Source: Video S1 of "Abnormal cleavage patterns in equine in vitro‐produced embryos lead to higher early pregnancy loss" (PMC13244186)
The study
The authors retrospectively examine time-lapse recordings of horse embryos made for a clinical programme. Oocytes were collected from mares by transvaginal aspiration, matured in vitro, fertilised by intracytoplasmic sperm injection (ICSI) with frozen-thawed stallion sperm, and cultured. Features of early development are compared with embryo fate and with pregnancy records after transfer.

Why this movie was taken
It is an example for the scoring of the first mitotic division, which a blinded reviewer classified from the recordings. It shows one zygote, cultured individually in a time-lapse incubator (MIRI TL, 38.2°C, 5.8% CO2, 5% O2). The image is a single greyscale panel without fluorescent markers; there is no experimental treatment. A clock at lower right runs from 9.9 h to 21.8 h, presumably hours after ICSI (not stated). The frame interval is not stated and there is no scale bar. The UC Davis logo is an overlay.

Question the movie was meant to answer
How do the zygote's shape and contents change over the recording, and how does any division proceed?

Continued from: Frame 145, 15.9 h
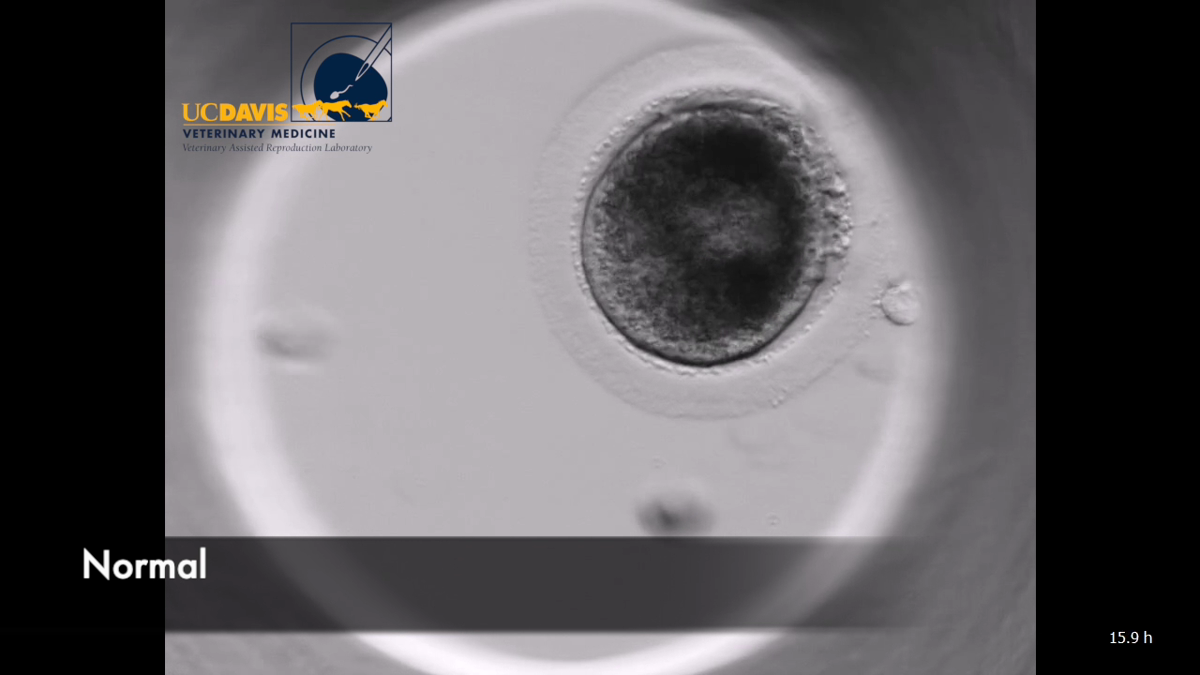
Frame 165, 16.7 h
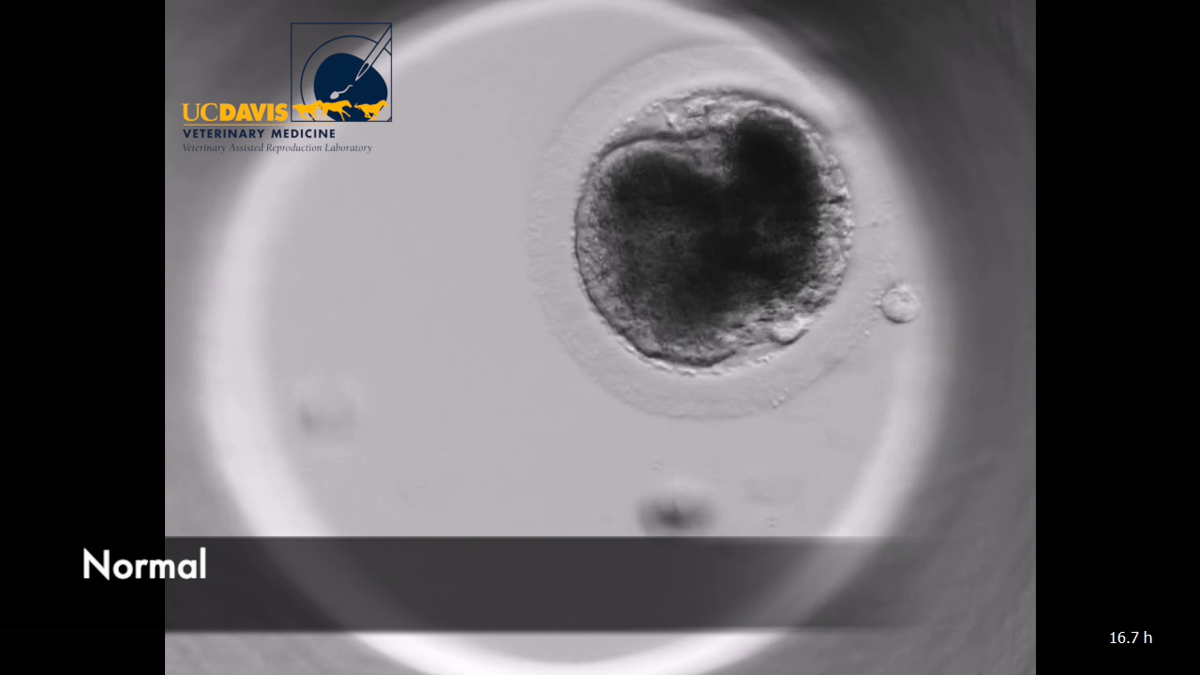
The zygote has probably begun first cleavage. A notch opens at about 16.5 h on the side next to the earlier shedding shoulder, and by 16.7 h it has cut the lipid mass into a heart shape with two unequal lobes. Unlike the broad early dent, this one narrows and advances quickly, as expected of an actomyosin ring. The far side only flattens, beside a refractile vesicle, so the furrow leads from one side and division is not complete. Pale cytoplasm partly fills the notch, so the membrane furrow may be shallower than the lipid suggests.

Beforehand, the clear zone faded by about 16.3 h as lipid darkened the centre, leaving a faint pale streak. By 16.6-16.7 h it lies roughly at right angles to the notch and reaches into both lobes. Lipid kept out of a spindle on that axis could leave such a streak, and with a furrow following, envelope breakdown and spindle assembly now look the likelier reason for the fading, though neither is visible and the contrast is slight.

The surface also roughens around much of the cell, and pale vesicular material spreads through the perivitelline space. Cortical contraction is probably driving further blebbing or shedding during cleavage, so it is too early to judge whether the daughters will be even.

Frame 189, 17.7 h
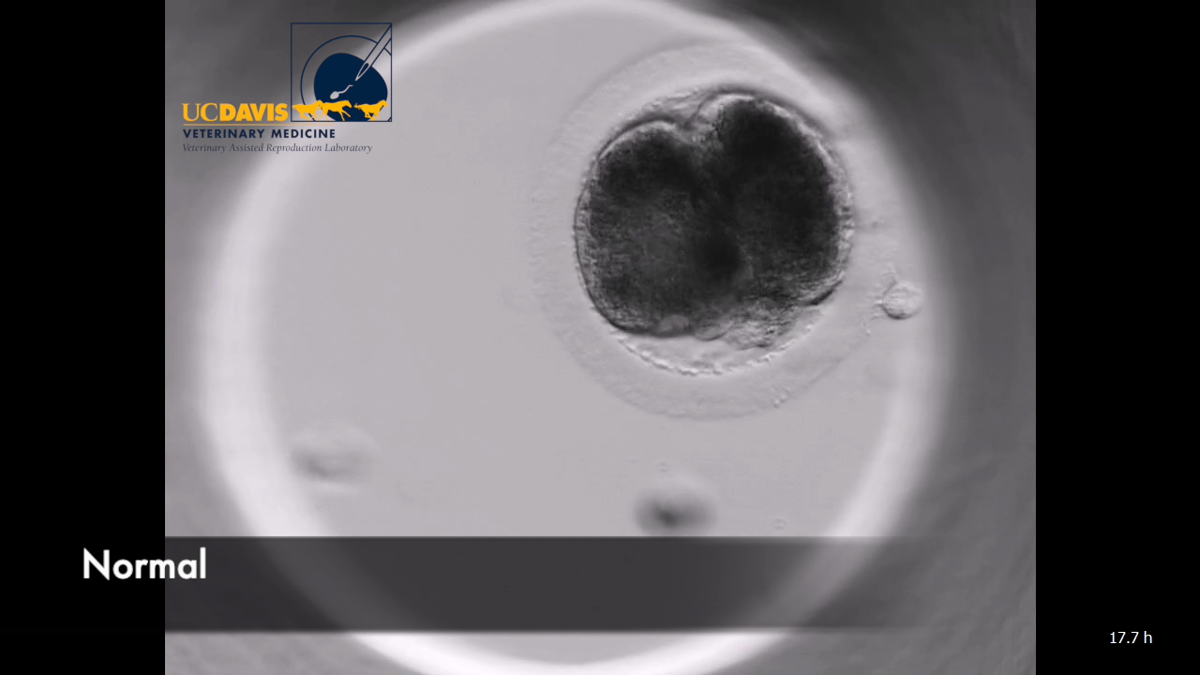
The zygote has cleaved into what look like two blastomeres of roughly similar size. The first notch remains, and by about 17.0 h the lipid also parts on the opposite side, where pale cytoplasm and blebs mark the other end of the division plane. This second indentation, missing earlier, supports an actomyosin ring closing fastest from one side. From about 17.2 h the lobes round up and press together, with a dark band between them that is probably overlapping lipid. It hides the membranes, so full separation cannot be confirmed.

The surfaces then become smoother, as expected when cortical tension relaxes after cytokinesis. The cells shift toward the original notch, opening the perivitelline space opposite, where a clump of granular fragments or blebs remains. Some cytoplasm may therefore lie outside both daughters.

A paler centre becomes clearer in one blastomere, and more faintly in the other. Nuclei are probably re-forming there as microtubules push lipid outward, though no nuclear envelope is visible.

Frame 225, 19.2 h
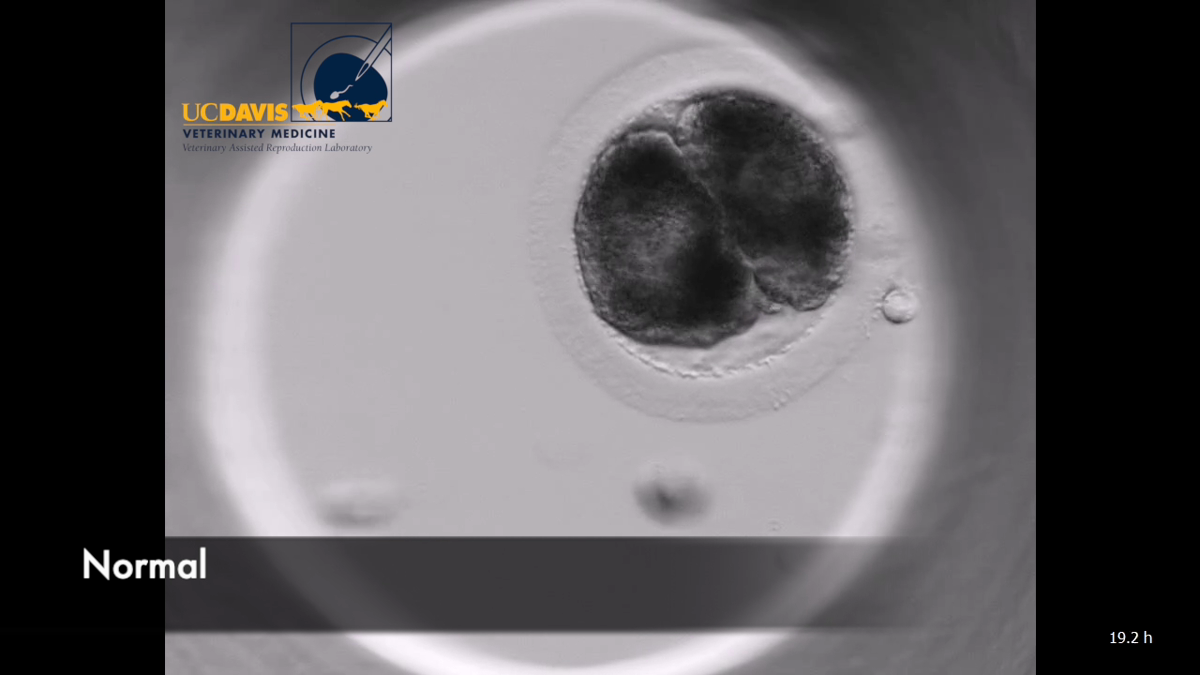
The embryo now reads as a two-cell stage. The dark band between the blastomeres resolves from about 18.2 h into a thin, continuous boundary running from the original notch to the opposite cleft, which strongly supports completed cytokinesis. The daughters flatten along this contact, probably through adhesion and relaxing cortical tension within the confining zona, although a slight roll could also bring the boundary edge-on. They remain roughly similar in size.

The granular clump at the far cleft shrinks as the adjoining blastomere gains a smooth, lipid-poor end between about 18.4 and 18.9 h. Much of what I considered lost cytoplasm was therefore probably part of this daughter, or blebs it took back; a little material remains in the cleft.

Inside, one daughter keeps its pale centre with dense lipid against the contact, and the other gains a rounded clear zone by 19.2 h. Each probably marks a re-formed interphase nucleus with lipid displaced around it, though no envelope or nucleoli can be seen.

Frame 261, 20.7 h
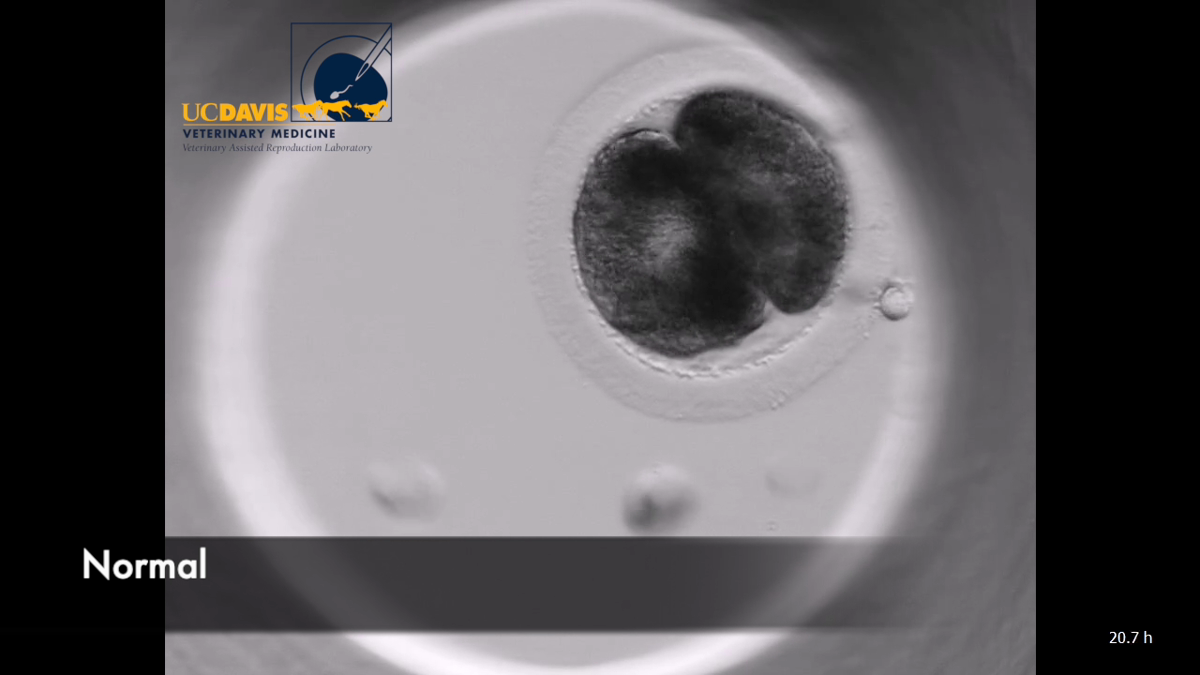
The two-cell embryo settles into interphase without dividing again: both daughters smooth out and round at their free edges. Blebs and ragged membrane at the far cleft disappear by about 19.9 h, leaving a clean notch, and the lipid-poor end of the adjoining daughter becomes rounded and gradually fills with darker cytoplasm. This supports the idea that much of that material belonged to this daughter, with cortical tension evening out and lipid spreading back in.

From about 19.7 h dark lipid blurs the thin boundary between the cells. Clefts persist at both ends, so the daughters have probably tilted and now overlap, rather than fused.

In one daughter the pale centre becomes more compact and brighter and lies nearer the contact, consistent with a nucleus surrounded by microtubule-sorted organelles. The other daughter's clear zone stretches and fades into patchy cytoplasm, so my reading of a nucleus there is now weaker, although lipid or tilt could be hiding it.

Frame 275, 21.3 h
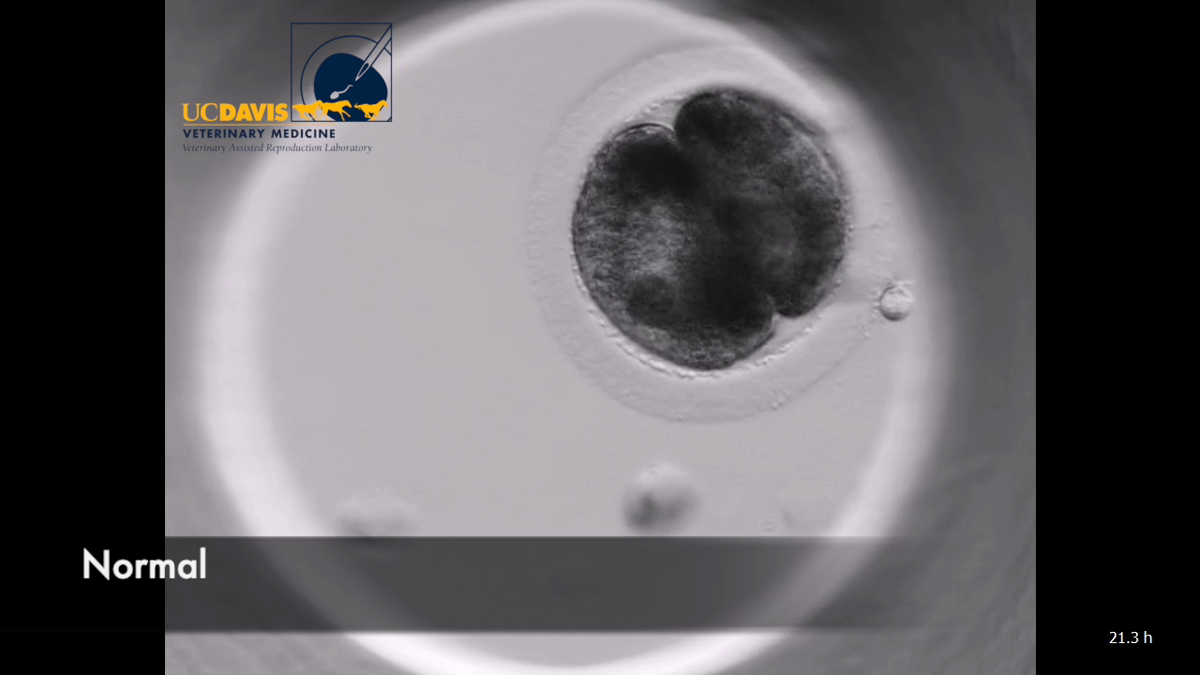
The two-cell embryo stays undivided, but the daughter with the clear centre spreads and redistributes its lipid. From about 20.9 h its end beside the far cleft advances smoothly into the perivitelline space until it nearly reaches the zona. Cortical relaxation, or a shift of the pair within the zona, could do this. Both clefts persist and no new furrow appears, so this is not a second division.

Inside that daughter, the compact pale centre I noted last time broadens and blurs toward the free surface. Lipid condenses into a rounded clump on its far-cleft side, distinct by about 21.2 h, while the cytoplasm under the membrane there becomes paler. Microtubule motors are probably sorting organelles around an unseen nucleus, although tilting could add to the change. Nuclear breakdown seems unlikely so soon after cleavage, but cannot be excluded.

The other daughter shows a faint, rounded paler area again, modestly reviving the idea of a hidden nucleus.

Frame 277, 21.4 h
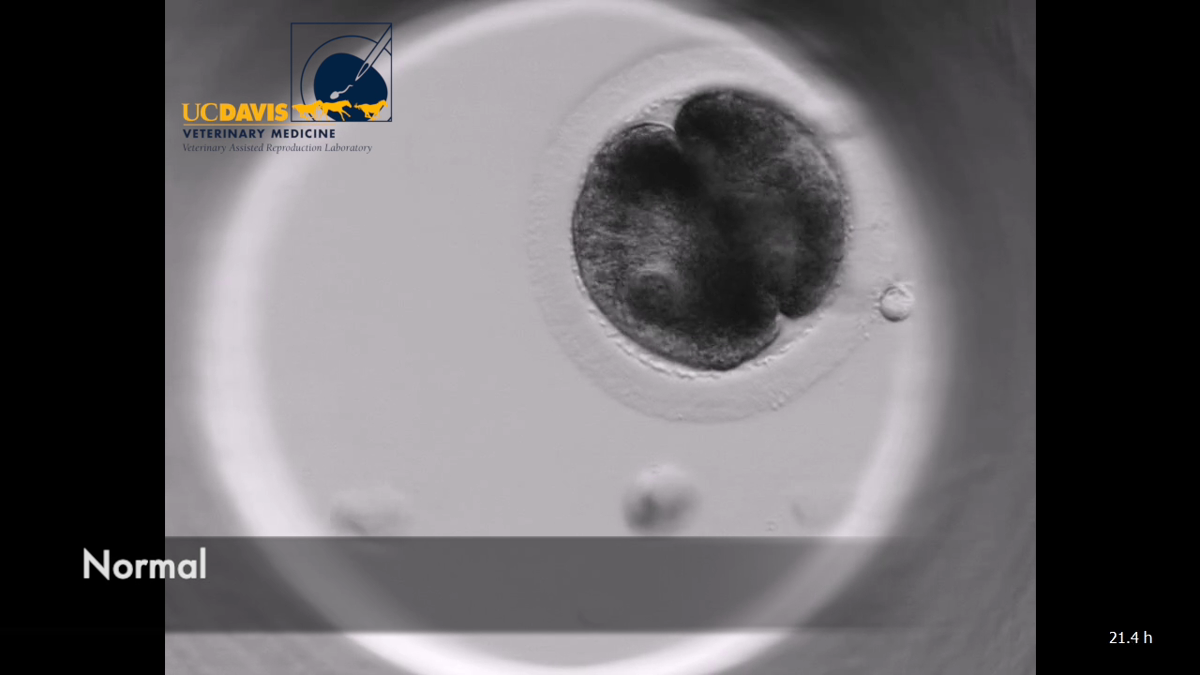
The embryo remains at the two-cell stage, with both clefts in place and no new furrow; the change over these few minutes is inside the daughter that has been redistributing its lipid. Its rounded clump, which looked uniformly dark, now has a curved, paler border around a mottled interior, so it reads more like a discrete round body. My earlier description of it as condensed lipid may therefore be too simple. It could be a nucleus coming into view as lipid moves off it, but a vacuole or a ring of clustered organelles would look similar, and a slight focus change or tilt could sharpen its edge. No nucleoli confirm a nucleus.

The broad pale area beside it persists, while the faint paler area in the other daughter becomes patchier, leaving a nucleus there uncertain. The first daughter's end at the far cleft looks slightly rounder, consistent with continued cortical relaxation or a small tilt.

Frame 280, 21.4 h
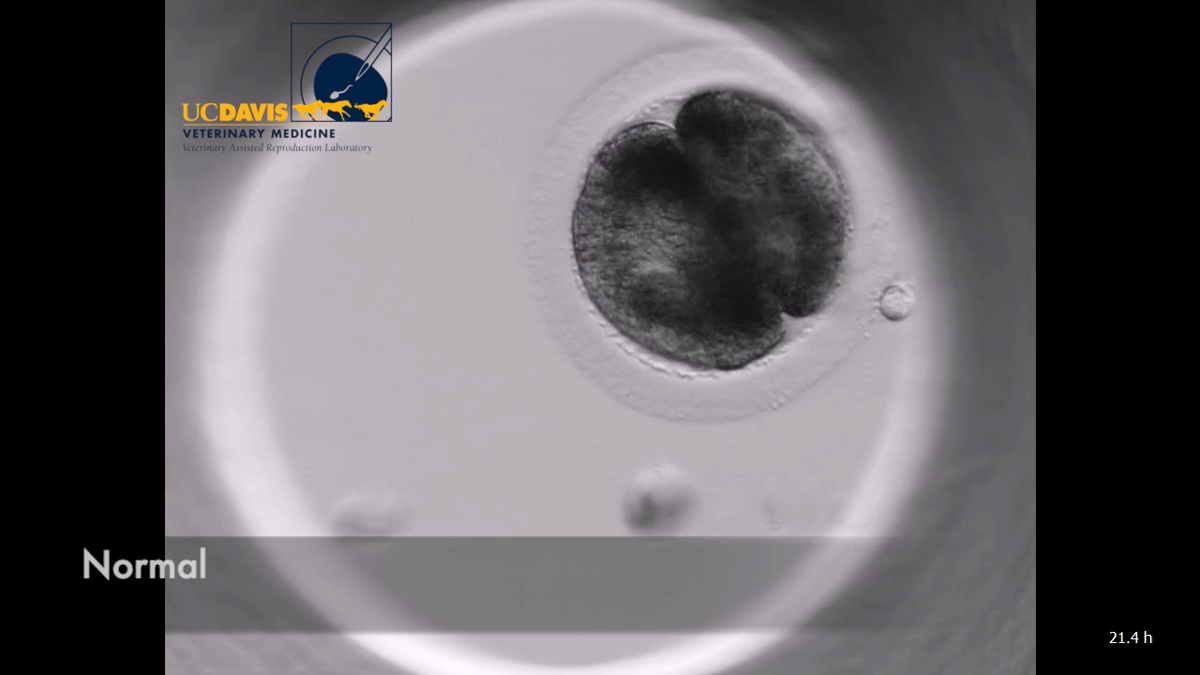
The two-cell embryo keeps both clefts, but the first daughter goes on spreading at its sister's apparent expense: the far cleft creeps around the embryo, and this daughter's projected area rises from about 1.4 to 1.5 times its neighbour's. Cytoplasm should not pass between separated cells, so a slow turn of the pair, bringing one daughter over the other, is a likely cause; the zona and its attached cell stay sharp, so refocusing is not.

Inside that daughter, the round body described last time becomes less distinct over about five minutes. Its curved border breaks into a pale patch, while part of its dark interior remains as a smaller, vaguer clump. The body was therefore not a stable landmark, which weakens my suggestion that a nucleus was coming into view. Lipid and organelles may briefly have lined up as a ring, they may be sliding back over a hidden nucleus, or the turn may be moving it out of view. Nuclear breakdown cannot be inferred from this.

The other daughter's cytoplasm also becomes more coarsely mottled, so organelle movement continues in both cells. No new furrow forms, consistent with interphase.

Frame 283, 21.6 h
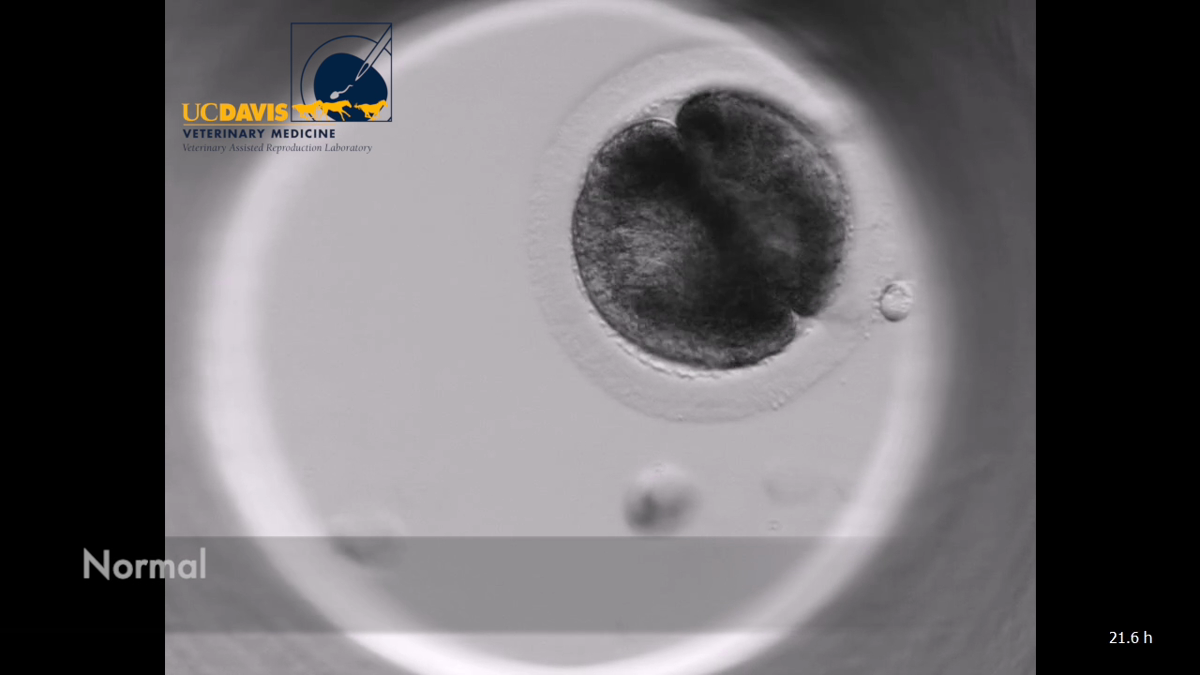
The two-cell embryo stays undivided as the first daughter continues to advance around the far cleft. Its blunt, slightly angular end becomes a smooth curve, and the cleft narrows to a small nick. Its projected area now reaches about 1.7 times its neighbour's, and the neighbour's outline has shrunk as this one has grown. A slow turn of the pair, bringing this daughter over its sister, would do both and is probably the main cause, although cortical relaxation and spreading against the neighbour could add to it. The original notch hardly changes, so the daughters have not come apart or fused.

Inside that daughter, the small pale patch merges into a broader, streaky pale area and the remnant of the dark clump becomes diffuse, confirming that neither was a stable landmark. The other daughter's cytoplasm becomes more evenly grey, leaving the dark lipid along the contact as a clearer oblique band. Organelles probably continue to move along the cytoskeleton in both interphase cells, but neither shows a definite nucleus.

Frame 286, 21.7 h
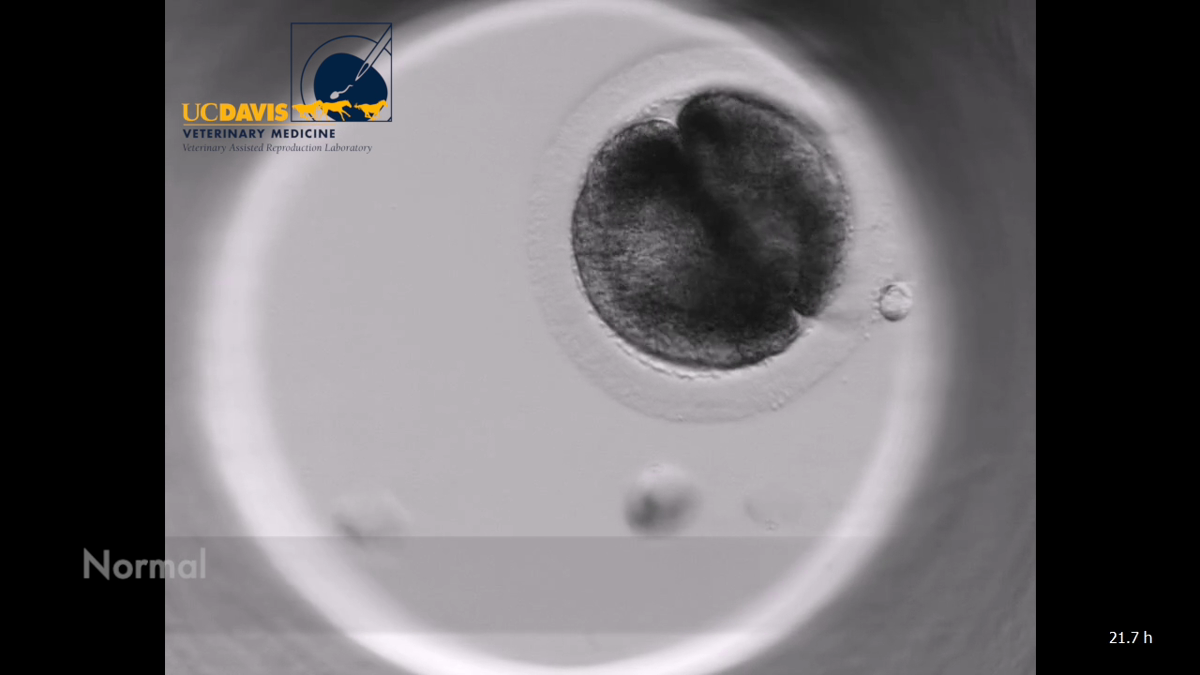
The two-cell embryo remains undivided, but it has not settled into a fixed arrangement. The far cleft moves slightly further around the embryo, and the first daughter covers about 1.7 times its neighbour's projected area, continuing the shift of the last few steps. The original notch stays where it was and no new furrow appears. The apparent size difference is probably growing because the pair is turning and overlapping, as the daughters should not exchange volume after cytokinesis, though the movie cannot measure either volume.

The interiors shift only slightly. In the daughter that had been redistributing its lipid, the streaky pale area dims a little and its grain rearranges. In the other daughter, a faint pale streak with darker cytoplasm beside it appears near the far cleft. It could be organelles moving along the cytoskeleton, or part of the sloping contact between the cells coming into view, which a turn would favour. Neither daughter shows a definite nucleus, so the interphase reading still rests mainly on the smooth surfaces and the absence of a new furrow.

